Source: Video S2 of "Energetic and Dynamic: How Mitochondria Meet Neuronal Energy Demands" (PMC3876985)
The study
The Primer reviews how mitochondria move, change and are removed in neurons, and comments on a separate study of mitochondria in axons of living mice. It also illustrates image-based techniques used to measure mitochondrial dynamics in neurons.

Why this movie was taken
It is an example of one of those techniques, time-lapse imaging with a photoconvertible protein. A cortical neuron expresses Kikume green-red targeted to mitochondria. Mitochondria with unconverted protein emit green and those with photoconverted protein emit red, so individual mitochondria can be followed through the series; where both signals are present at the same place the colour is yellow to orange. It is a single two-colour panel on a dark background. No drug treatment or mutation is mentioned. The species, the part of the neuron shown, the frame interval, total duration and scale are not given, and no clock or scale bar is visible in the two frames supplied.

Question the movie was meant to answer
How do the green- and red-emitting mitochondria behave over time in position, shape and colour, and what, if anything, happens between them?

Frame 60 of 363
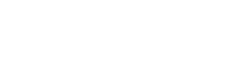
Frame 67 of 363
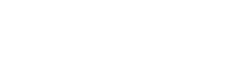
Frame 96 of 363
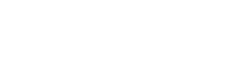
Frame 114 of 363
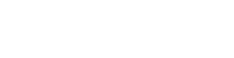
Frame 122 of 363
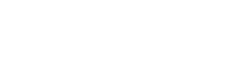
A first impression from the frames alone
A displaced small mitochondrion stays away for most of the movie, then steps back close to where it began. Before the traveller arrives, the small mitochondrion sits in one place (1-60). After the encounter it reappears behind, about one to two of its own lengths farther back (94-96), and stays near there until about 253. It shifts part of the way back by 259, then steps at 321-331 to close to its original place and stays there to 363. The notes record the displacement and the late step, but not that the step undoes the displacement. Two preferred places suggest position-specific anchors in the neurite, perhaps a synapse, a cytoskeletal or ER site, or an elastic tether that finally wins. If the small body after 94 is a new fission fragment, a return to the same place would favour a site-based anchor even more strongly.

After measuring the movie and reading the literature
Nudged small mitochondrion later steps back near start
In one movie, a small parked mitochondrion shifted by about its own length when a travelling one met it and much later stepped back to within a few pixels of its old place, but this single event cannot show that it was returning to a fixed anchor point.

The test that would decide this, many tracked encounters with anchor markers, cannot be run on this movie, and the test that could be run, for two preferred places, came out negative. What follows rests on one small mitochondrion in one movie.

The displacement is real. The small green body sits at x 139-142 in frames 1-60 and at 150.4 in frames 98-253, while a faint landmark stays within 1.5 pixels in x. During contact it lies on the traveller's far side until about frame 71, appears to change sides by about 72-74, and is seen alone from frame 86, earlier than reported. The two bodies are unresolved for about ten frames and both are green. Combined brightness rises and fluctuates, so fusion followed by fission cannot be excluded.

The late step is also real: 5.5 pixels left at 331, landing within about a pixel of its place just before contact. Other measurements weaken the story. It stepped 3 pixels left at 254 and 3 right at 301, and after the last step crept right at once. Its mean end and start differ by 3.4 pixels. Spacing to its left neighbour is 118.6 before, 129.3 after displacement and 128.7 at the end, so in that frame it does not return. Surrogate wandering looks as two-placed as the data in 38% of runs.

Comparable steps need no displacement. The left mitochondrion, with nothing visible near it, makes an equal leftward step at 287; later the two creep right together. Crude nulls end as near the start in roughly 10-15% of runs.

Some evidence goes the other way. The red mitochondrion, met by the same traveller, moved from 88-90 to 100 and back to 89-91, so two of two encountered, trackable bodies moved off and came back. It did so while overlapping the traveller and later settled at 80-82, so I count it as weak support for a site or tether.

Video S1 gives no clean test. The Primer's text and both figures do not mention the small body. The nearest paper opened, PMC6579510, already reports travellers pausing near parked mitochondria and local wiggling of parked ones; only this single displacement and near return is left as new.

I judge loose anchorage with occasional short steps most likely. What was seen is motion; the cause is untested.

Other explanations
1. Site-based anchor or elastic tether (about 15%). For: near return after about 245 frames; abrupt step; the red body's displacement and return. Against: it creeps on after landing and crept before contact; spacing to the left neighbour never returns; two places no better than surrogate wandering; a simple elastic tether should pull back soon (inference).
2. Neurite sliding or reshaping as the whole cause (about 10%). For: shared late creep, y shift, red/fused body also moves left late. Against: the left body steps at 287 and the small one at 331; frame-to-frame motion is uncorrelated or weakly negative.
3. The body after 86 is not the original, for example a fission fragment (about 15% as an identity question; overlaps the others). For: unresolved at 72-83, both green; combined brightness is not conserved: 12.7 thousand (59-62), 15.2 (69-72), 14.5 (73-82), 18.0 (86-91), 14.6 (92-96), 16.4 (97-103), and it still rises when divided by the left body. Against: the small body's own intensity is similar before and after (about 2200-2500 and 1950-2150), and the fluctuation is too large for brightness to decide.
4. Stage drift, duplicated frames or tracking error (about 2%): landmark steady, no duplicates.

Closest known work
Nearest: PMC6579510 (opened in passages), zebrafish axons. Same: stationary mitochondria act as roadblocks where passing ones pause or slow, and stationary mitochondria are known to show local 'wiggling' that likely reflects extent of anchorage (it cites Misgeld 2007 and Gutnick 2019). Differs: it does not, in the passages read, follow displacement and later return of the parked body. That 1 of 1 example is all that is left as new.
PMC4705540 (opened in passages): moving and stationary axonal mitochondria fuse and separate in fly larvae (27 of 35 events were moving with stationary). Differs: no displacement and return.
PMC13131547 (opened in passages): model of steric mitochondrial collisions and jams; no site memory in the passages read.
PMC4948842 (opened in passages): mitochondria at presynaptic boutons; cites Obashi and Okabe 2013, not found in the search.
PMC4930613 (not opened, search result only): DISC1 and syntaphilin anchoring.
The search matches only titles and abstracts, so absence is weak evidence.

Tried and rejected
Stage drift (landmark steady) and duplicate frames (none). The rightmost mitochondrion as a fixed reference: noisy, contaminated by travellers before about frame 55 and after 340, moves about 4 px late; against it the spacing roughly does return, but I gave this little weight. Two-body fitting at 72-83: unreliable. Brightness as a test of identity: varies too much. Two dwell places: not above surrogates. My earlier statement that combined brightness was steady is withdrawn. Video S1 as a control: too coarse; one tracker failed.

